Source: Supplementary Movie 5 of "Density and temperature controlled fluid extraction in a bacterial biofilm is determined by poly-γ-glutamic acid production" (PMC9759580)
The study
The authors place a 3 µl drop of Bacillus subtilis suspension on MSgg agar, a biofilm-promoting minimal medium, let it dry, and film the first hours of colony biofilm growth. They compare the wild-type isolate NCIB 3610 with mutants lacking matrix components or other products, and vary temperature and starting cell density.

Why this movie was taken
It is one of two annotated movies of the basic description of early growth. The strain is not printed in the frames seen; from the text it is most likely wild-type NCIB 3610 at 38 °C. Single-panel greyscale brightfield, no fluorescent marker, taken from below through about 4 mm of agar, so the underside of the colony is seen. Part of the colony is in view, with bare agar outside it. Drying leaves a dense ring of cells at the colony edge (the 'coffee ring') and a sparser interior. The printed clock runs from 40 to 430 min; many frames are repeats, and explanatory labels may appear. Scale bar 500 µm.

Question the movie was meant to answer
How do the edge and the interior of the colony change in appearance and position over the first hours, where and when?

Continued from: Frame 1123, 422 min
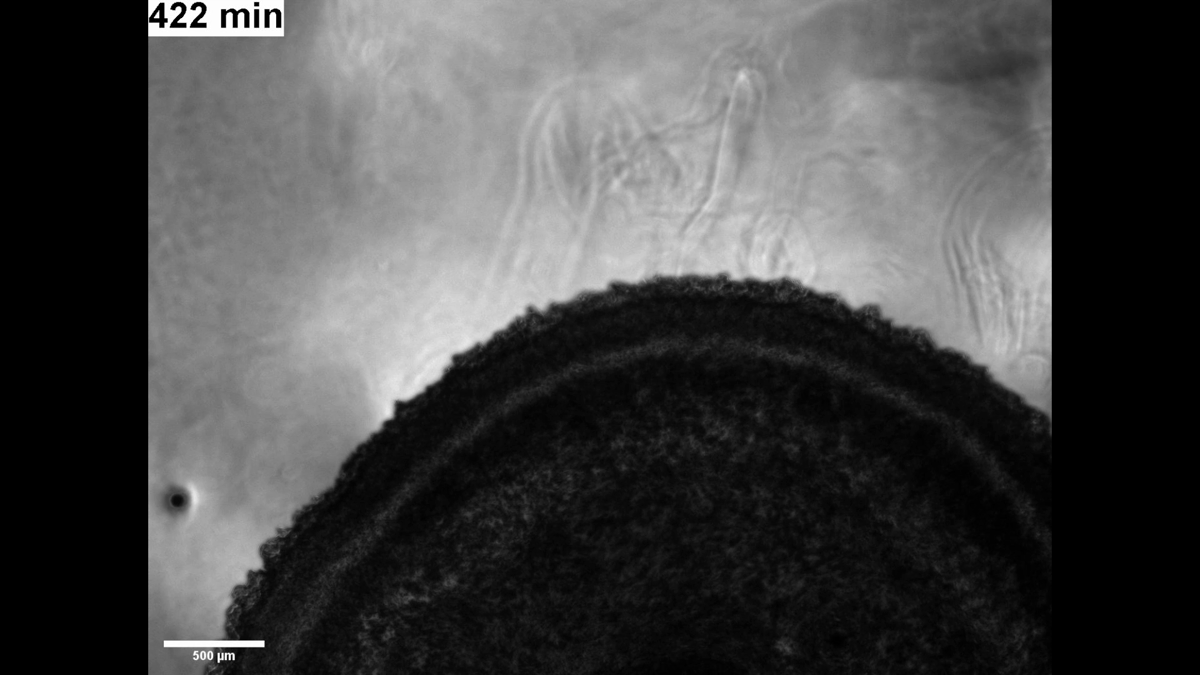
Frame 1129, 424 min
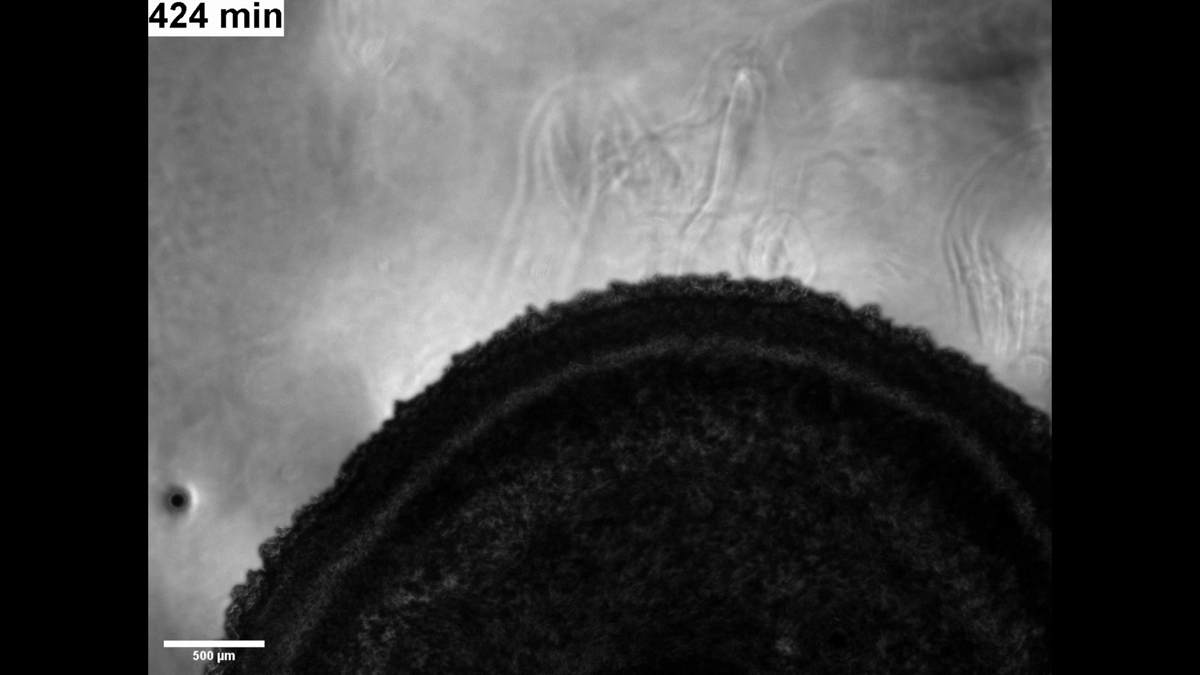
The colony does not visibly change its form over these 2 min, which is only a small fraction of a generation. At the earlier pace of roughly 1.3 µm per minute, the margin should advance only about 3 µm, too little to give a new rate. The lobes and the loops of the thin fringe keep their shapes and neighbours, so the front behaves as a coherent mass of cells on this timescale. That fits slow pushing by growing, probably matrix-bound chains better than a sudden fluid surge or free-swimming cells, although chains are still not resolved.

Behind the fringe, the colony looks slightly darker, but the whole of it drops in one step, the deep interior had almost stopped darkening, and the bare agar dims slightly too. This is most likely a change in the imaging and says nothing about cell growth. The mottled band and the narrow pale ring hold their positions, so the layer behind the front remains fixed.

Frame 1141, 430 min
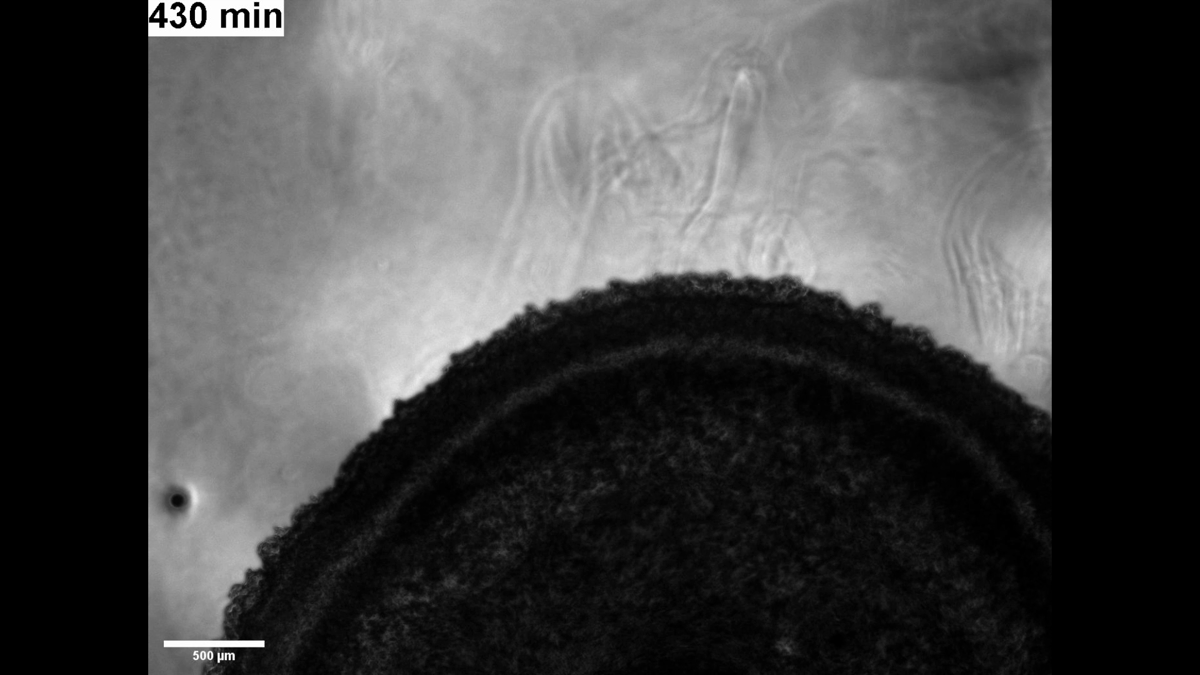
The colony keeps expanding slowly at its edge, and its layered form is otherwise unchanged. Over these 6 min the margin creeps outward by roughly 5-10 µm, near the limit of what can be measured but in line with the earlier pace of about 1.3 µm per minute. Individual lobes and the loops within the thin fringe remain recognisable as they move, so the front still advances as a cohesive mass. This supports pushing by growing, probably matrix-bound chains, although fluid may still ease their spreading over the agar.

Behind the fringe, the pale ring and the inner mottled band dim by about a tenth while their patterns persist, whereas the deep interior no longer darkens. Continued division thickening the outer part of a largely stationary layer would explain this, and the stable pattern fits cells held in place rather than swimming. Six minutes is well under one generation, so little new structure is expected, and the movie ends with edge expansion still under way.

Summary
*Bacillus subtilis*, probably NCIB 3610, turns a dried deposit into a thick, expanding colony through growth, fluid uptake from the agar and, probably, a passing motile phase at its rim. At 40 min its cells form a narrow coffee ring around a patchy interior. The gaps there become smooth, probably liquid-filled, until about 86-96 min, then fill to a nearly continuous mesh by 148-158 min. From about 138 min the rim roughens and pushes outward, probably as growing chains buckle.

By 192-198 min the rim rounds into a smooth ridge and its advance nearly stops. The ridge then swells, mainly inward, from about 215 to 440 µm at 262 min and about 600 µm by 306 min, faster than growth alone readily explains. From about 270 min its texture reshuffles between images, consistent with the motile cells labelled there in the study's annotated copy. Its inner border dissolves around 298-316 min. The rim's texture then becomes fixed between about 320 and 366 min, and a pale, mottled band moves inward, in keeping with the motility arrest front the authors mark. The margin speeds up from about 300-316 min, and after about 345 min a scalloped, then lobed fringe leads expansion of roughly 1.3 µm per minute, still under way at 430 min. Swimming cells, chains, matrix and fluid were not directly resolved.

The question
The interior changes first: pale gaps widen by 54 min, and a continuous mesh replaces them by about 158 min (180 min frame). The edge thickens from about 86 min, roughens and advances by 180 min, then nearly stalls outward while its ridge widens inward (262 min). The ridge's inner border is lost by about 316 min, but its old crest remains as a boundary inside a paler outer band (366 min). A lobed fringe then advances while a mottled band shifts inward through a stationary layer (422 and 430 min). The margin moves roughly 220-260 µm in total, about two-fifths of it after 350 min.

The movie answers where and when clearly for the visible arc. It answers the causes only partly, because brightfield cannot separate cell density, thickness and surface slope, and images 2 min apart cannot follow swimming.

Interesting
The front grows ragged, becomes smooth and nearly pinned, then grows ragged again. Surface tension of the swollen rim may confine chains until growth overcomes it, and the later raggedness comes as the rim's cells stop reshuffling. I am confident of the sequence, but only moderately of this cause. Imaging labelled cells at video rate in surfactin, flagellum and chaining mutants would test it.

The ridge swells inward over occupied ground while its outer edge barely moves. Cells and matrix may wet the interior and make it easier to spread over than bare agar. The asymmetry is clear; osmotic swelling is plausible. In related strains poly-γ-glutamate draws in water and makes a fluid outer annulus with rapid motion, but NCIB 3610 normally makes little of it (PMC12934947), so the solute here is open. Profilometry on agar of different osmolarity, with and without each polymer, could test this.

The late pale ring lies close to the ridge crest of 262 min and near the inner side of the original coffee ring. The founding deposit may leave a lasting difference in thickness or cell state, but an optical effect of slope is equally possible, so confidence is low. Height maps combined with motility and matrix-gene reporters, from drops dried with and without a coffee ring, would help decide.

